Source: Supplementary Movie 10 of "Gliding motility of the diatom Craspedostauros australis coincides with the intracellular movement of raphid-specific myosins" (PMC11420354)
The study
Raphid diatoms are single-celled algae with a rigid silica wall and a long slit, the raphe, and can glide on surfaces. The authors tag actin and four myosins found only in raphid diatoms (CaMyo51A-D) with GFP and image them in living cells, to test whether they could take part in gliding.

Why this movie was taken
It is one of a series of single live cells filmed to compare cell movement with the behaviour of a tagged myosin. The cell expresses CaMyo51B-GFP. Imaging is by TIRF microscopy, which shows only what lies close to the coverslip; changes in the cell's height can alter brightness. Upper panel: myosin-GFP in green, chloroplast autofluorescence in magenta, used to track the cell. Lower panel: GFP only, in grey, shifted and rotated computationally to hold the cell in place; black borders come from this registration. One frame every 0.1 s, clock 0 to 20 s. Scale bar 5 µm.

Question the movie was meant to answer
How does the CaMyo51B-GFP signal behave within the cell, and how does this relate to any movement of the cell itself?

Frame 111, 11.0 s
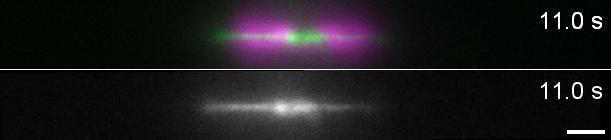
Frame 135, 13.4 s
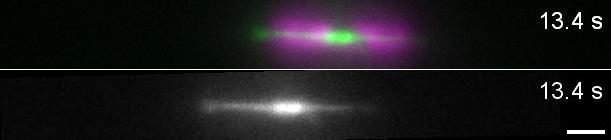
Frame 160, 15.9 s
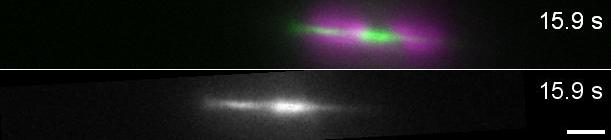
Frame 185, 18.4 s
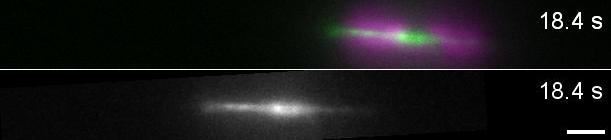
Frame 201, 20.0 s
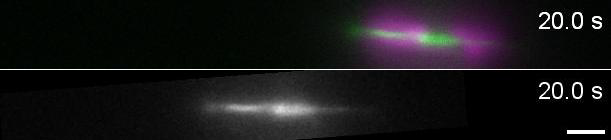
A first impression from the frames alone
Leading-arm motor runs rearward two to three times faster than the cell glides. The notes measure leading-arm streaks at about 5-6 µm/s relative to the cell, while the cell slows to about 1-2.4 µm/s after 11 s. Streak speed stays near constant as cell speed varies. If every motor held a strand fixed to the surface, the two speeds should match. Inference: this may be the unloaded walking speed of uncoupled motor, with only some motor engaged, or strands may slip. A constant motor speed under varying cell speed would suggest that coupling, not motor speed, sets gliding speed.

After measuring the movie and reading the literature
Diatom gliding motor outruns the cell it propels
In the front half of a gliding diatom, tagged motor protein runs backwards about three times faster than the cell moves forward, which the source paper already reports and attributes to slack in the drive; in the four cells measured with this motor the streaks also slow towards the cell's middle, for a reason that is untested.

A raphid diatom is thought to glide by walking myosin along actin beneath its raphe slit while the myosin drags sticky strands that grip the glass. With perfect grip, motor would run backwards inside the cell exactly as fast as the cell moves forward. What would prove slip, imaging strands or force together with the motor, cannot be done on these movies.

The first reader's observation holds. From 10 to 20 s, streaks in the leading arm run rearward at 5.25-6.5 µm/s while the cell glides at about 1.5-2.4 µm/s, in 7 of 7 overlapping windows, well above a shuffled null. Registration agrees with chloroplast tracking. The streaks start at about 6 s, mostly before the cell moves. Leading streaks beat the cell in all five other movies opened. Over the four CaMyo51B cells this is 22 of 22 windows, or 18 of 21 with a filter that cancels flicker, the three failures all in Movie 4. Once the cell in Movie 11 stops, the coherence falls to about 0.1.

It is also a main result of the source paper. Fig 4 gives a motor-to-cell ratio of 2.3 for CaMyo51B, Fig 5a plots this cell, the Discussion blames compliance, slippery anchorage or elastic strands, and a referee discussed it. Slip or stretch remains the best explanation, untested.

Whether motor speed is constant is undecided. Across four cells it rises with cell speed (Spearman 0.82; 0.56), but with cell means removed the trend disappears (0.13, p=0.58).

What the passages I read do not state is that the streaks curve. They slow from the leading arm to mid-cell in 4 of 4 CaMyo51B cells pooled and 19 of 21 windows, although the earlier filter gave 15 of 22, with Movie 11 mostly against. Planted constant-speed streaks stay nearly flat in the middle. Pooled mid-cell speed is close to cell speed in 3 of 4 cells, but only 10 of 21 single windows come within 25%, and it does not follow cell speed within cells (0.17, p=0.48). Curved streaks are also visible in a slow CaMyo51D cell whose motor runs to the centre from both ends (Fig 6b). That points as much to a local feature of the track near the central nodule as to a grip zone. The authors' half-cell averages would hide the slowing; its cause is open.

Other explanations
1. Sampling alias (3%): about 4.5 px per frame at 6 µm/s, but streaks are continuous and curve smoothly; the authors' kymographs show the same. 2. Registration jitter or flicker (3%) as the cause: these make horizontal bands (8.3, 9.3 s), and two position measures agree; flicker does spoil windows (values at the 16.7 scan limit; three low Movie 4 windows). 3. Valve curvature: projected speed would be lower at the tips; it is higher, so geometry cannot create the excess. 4. Fast myosin not mechanically tied to gliding (cargo or membrane transport), about 20%: fits motor running before movement; the paper shows coincidence at starts, stops and reversals, but no knockout or load test. 5. Two populations, free-fast and engaged-slow: not excluded. Mid-cell patches look stationary over the glass in this movie, but smoothly curved streaks in Movie 12 fit a single slowing population.

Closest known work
PMC11420354 (opened; the source): same observation, same cell, same explanation. Left as new: only the change of speed along the cell, which half-cell averages hide. PMC13056149 (opened, passages; same species): traction at one or both raphe branches, contact sites that switch, and a caution that traction and contact sites may not coincide because strands are elastic; no position-resolved myosin speed in the passages read. Not opened, title or abstract only: PMC11962607 (raphe shape and gliding), PMC5458120 and PMC12849310 (motor-clutch in other cells), PMC4014417 (elastic coupling in Myxococcus).

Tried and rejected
Fast streaks confined to the leading arm: rejected in several windows, though trailing speeds here are filter-dependent (5, 12, 38). One universal motor speed across cells: not supported (36, 38). Motor speed following cell speed within a cell: no evidence (38). Mid-cell speed as a readout of cell speed: not established (Spearman 0.26; 0.43 overall, p=0.054, and 0.17 within cells). First cell track in Movie 12 caught a neighbour and clock text and was replaced (13, 14). Filter choice matters: the local row-mean filter of a check cancels flicker but favours slower values; a 1.5 s high-pass brings up a 2-3 µm/s component in the leading arm (12).

